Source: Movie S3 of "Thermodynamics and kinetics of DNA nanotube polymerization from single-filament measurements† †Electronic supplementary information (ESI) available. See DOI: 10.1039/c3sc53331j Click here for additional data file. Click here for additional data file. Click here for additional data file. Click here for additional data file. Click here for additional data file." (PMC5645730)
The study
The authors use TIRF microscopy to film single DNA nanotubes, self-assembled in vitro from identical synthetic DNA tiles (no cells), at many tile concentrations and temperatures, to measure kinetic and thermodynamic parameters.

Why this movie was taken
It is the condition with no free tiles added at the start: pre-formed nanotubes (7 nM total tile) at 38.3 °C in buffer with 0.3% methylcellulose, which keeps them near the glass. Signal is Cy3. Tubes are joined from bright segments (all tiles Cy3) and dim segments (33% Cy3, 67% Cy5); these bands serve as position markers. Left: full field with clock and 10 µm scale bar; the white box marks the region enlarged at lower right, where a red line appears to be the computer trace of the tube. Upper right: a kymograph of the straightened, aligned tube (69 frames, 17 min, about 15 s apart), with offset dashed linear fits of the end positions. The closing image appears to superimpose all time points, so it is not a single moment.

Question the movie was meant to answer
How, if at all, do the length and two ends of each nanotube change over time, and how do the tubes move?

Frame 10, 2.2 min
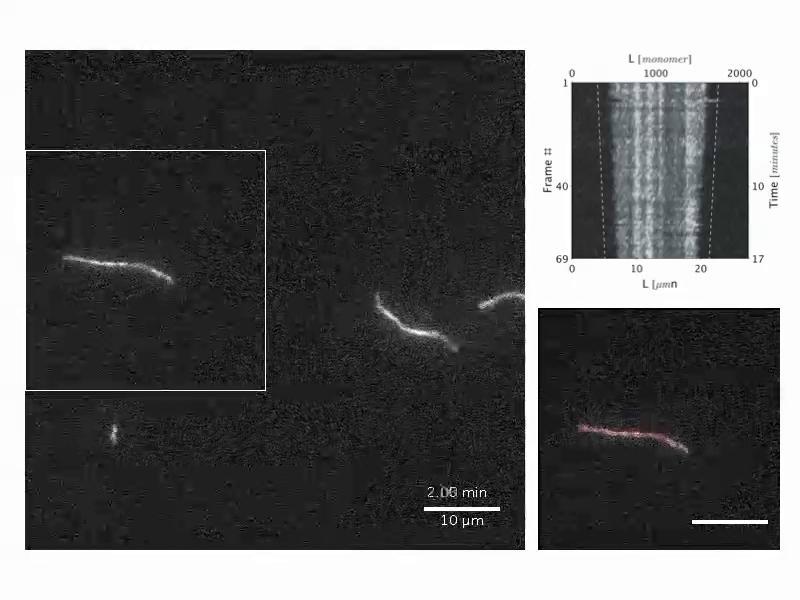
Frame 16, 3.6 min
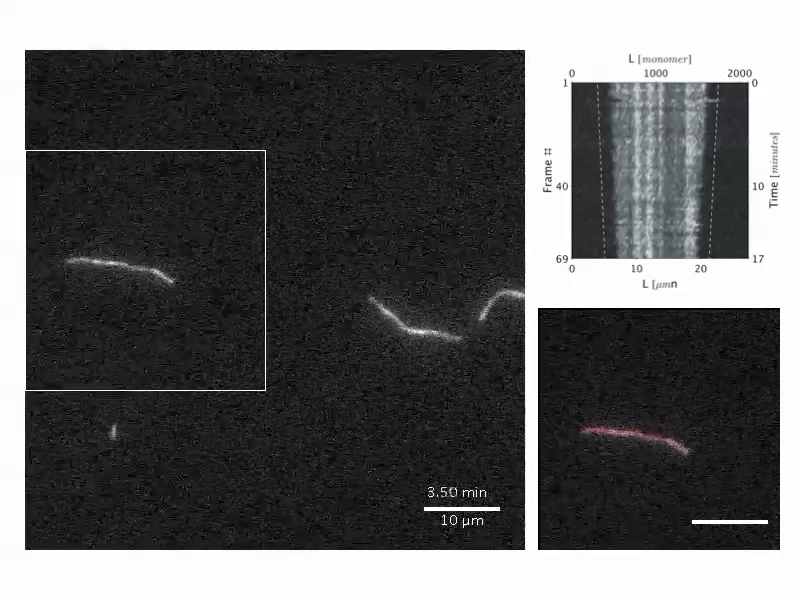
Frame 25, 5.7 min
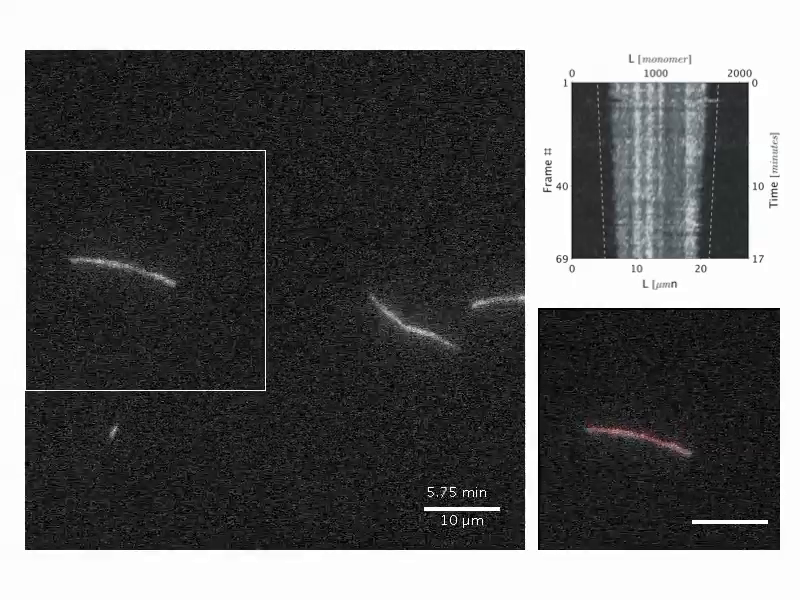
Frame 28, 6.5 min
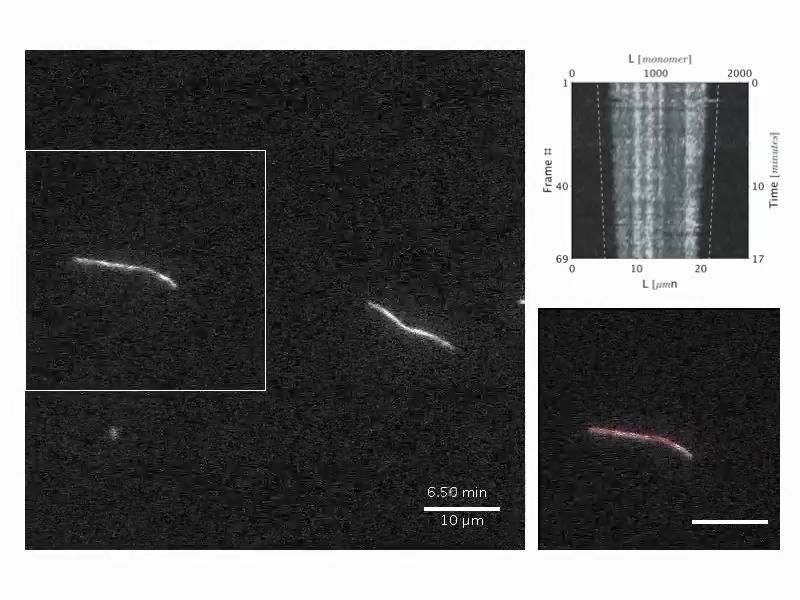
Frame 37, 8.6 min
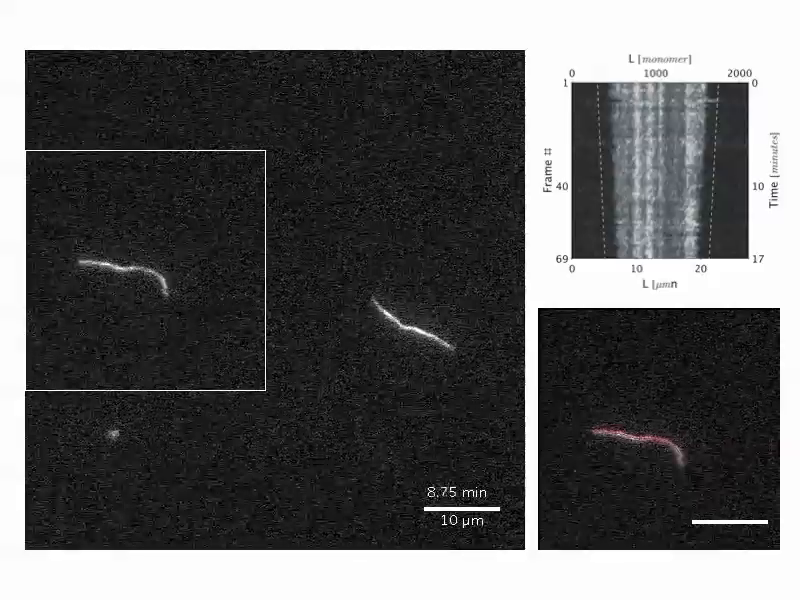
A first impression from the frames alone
The boxed tube switches abruptly from near-immobile creep to large back-and-forth axial sliding after about 11.25 min. Seen: for the first 11 min the trailing end creeps slowly one way, about 2 µm in total. That is more than end loss at the kymograph rate would give, and the opposite end moves the same way early on, so part of it is a slow slide. As the curled leading end straightens (11.25-11.75), the tube moves about 2 µm back. It then makes excursions of 1.5 to several µm between successive sampled frames, up to about 7 µm between 13.75 and 15.25 min. The tube has shortened only slightly by then, so lower drag cannot explain the change. Inference: a constraint was released, either a weak surface contact or a curled end acting as an anchor in the methylcellulose. Chance diffusion is a weaker explanation because the early steps are consistently small.

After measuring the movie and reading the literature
A held DNA tube suddenly starts sliding freely
One shrinking DNA nanotube stayed almost still lengthwise for 11 minutes and then, within about two 15-second frames, began wandering along its own axis with about eight-fold larger steps; this sharp release was seen in one of the four long tubes that could be followed for a whole movie.

Under methylcellulose a DNA nanotube near glass should snake along its own length by thermal motion. The boxed tube did so only after about 11 minutes. With Cy3 bands as markers, the axial step per 15 s rose from 0.15 to 1.21 um rms, at a change point no permutation matched. The slow early creep is also real sliding, 1.5 um in all, mostly one slip between 4.5 and 7 min. This sharp release was seen in 1 of 4 long tubes followed for a whole movie; neither S4 tube showed one.

The field supplies its own controls. The second tube never slid measurably, so the stage did not move. The tube at the right edge was meanwhile moving by about 1 um per frame. Mobility was therefore a property of each tube, not of the fluid as a whole. After release the boxed tube behaved like a plain diffuser, with steps like those common in S4. The long hold, rather than the later sliding, is what needs explaining.

Slow spells occur elsewhere. Both usable S4 tubes had four-minute spells quieter than any shuffle (0.21 and 0.11 um rms). But these came on gradually; the S4 boxed tube has no significant single change point, and the left tube went from mobile to slow. They support uneven mobility, not two clean states.

The cause is untested. Release of a weak contact or snag on the tube body fits best (about 60%), but no contact is visible, the tube slipped while held, and transverse motion rose only slightly. The reader's bent-tip anchor remains a serious rival (about 33%). Motion began with the tip still bent 40 degrees, straighter tips did not free the tube earlier, and later bends did not stop it, though on 3-4 frames each. On the other side, held steps were smaller when the tip was more bent, and most of the later sliding took place after the tip had entered a new path. Passivated glass, many tubes and faster frames would decide.

The paper reports reptation and says this tube 'switched between two paths', and plots both branches. It does not, in the passages and figures I opened, report the change in mobility; its aligned kymograph removes it, and the supplement says tubes were 'consistently able to diffuse'. Constraint release is known for DNA nanotubes in actin networks and trapping and hopping for adsorbed DNA. What is left as new is one measured abrupt axial release near glass. Shrinkage was 0.17 um/min held and 0.13 free, about 1.6 standard errors apart; the tube that stayed still slowed too, so no effect on the paper's main measurement is shown.

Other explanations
1. Bent tip or path end as anchor, including entry into a new path (about 33%). For: during the hold, steps were smaller with the tip bent 40-70 degrees (0.06 um, n=19) than 20-40 (0.19, n=20); the early slip ran while the bend was smaller; the tip left its old branch by 11.5 min and most later large steps occur with the tip in the new, upper branch. I earlier stated that sliding stayed large in the old path; only the first one or two steps were there. Against: motion began with the tip still bent 40 degrees; bends under 20 degrees before 11 min did not free it (rms 0.21, n=4); opposite bends of 40-70 degrees after release did not stop it (0.79, n=3); S4 tubes have slow spells while nearly straight (end-to-end/contour 0.98). The n=3-4 tests are weak.
2. One constant diffusion process by chance: <1%.
3. Stage, flow, focus, splice or tracking artefact: about 2% (second tube, steady intensity, injected shifts).
4. Shorter tube, lower drag: <1%; length fell smoothly 15.4 to about 13.3 um.
5. Loss of a bundled partner: about 3%; no intensity step.

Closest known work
Nearest opened: PMC8879693, single DNA nanotubes reptating in entangled or crosslinked F-actin, with constraint release inferred from transverse MSDs. Same filament kind and concept; different surroundings, no abrupt axial release. Left as new: one measured abrupt axial release near glass under methylcellulose.
PMC5430964 (opened in passages): flexible lambda DNA weakly adsorbed to microposts, trapped/hopping by hidden Markov analysis. Same kind of trap and release; different polymer and geometry.
PMC5645730 (source, opened): path switch and reptation reported, mobility change not.
Abstract only: PMC5524339 (actin moving intermittently on sparse strong-binding myosins, motor-driven), PMC2443286 (methylcellulose and actin), PMC5799238 (simulation of entangled stiff polymers).
My ten searches found no report of on/off axial mobility of DNA nanotubes; that covers openly licensed titles and abstracts only. The Hariadi thesis was not available.

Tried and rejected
S4 left tube first cropped at the white box; repeated with the line removed, slow spell persisted. The S4 boxed tube's a check change point came from a tracking outlier; clean repeat is not significant (p 0.70). S4 bottom tube is cut by the box and scale text, excluded. The S1 tracker uses centroids and picked up static label text; one 8.2 um row near the label (0.13 um rms) may be text and is not counted as a held tube. Its long object is a bundle, 0.53 um rms. Search for a pinned point: shallow transverse minimum about 1.2 um left of centre, not a tether site. Per-end shrinkage too noisy. The script in a check stopped on the right-edge tube; redone in a check.

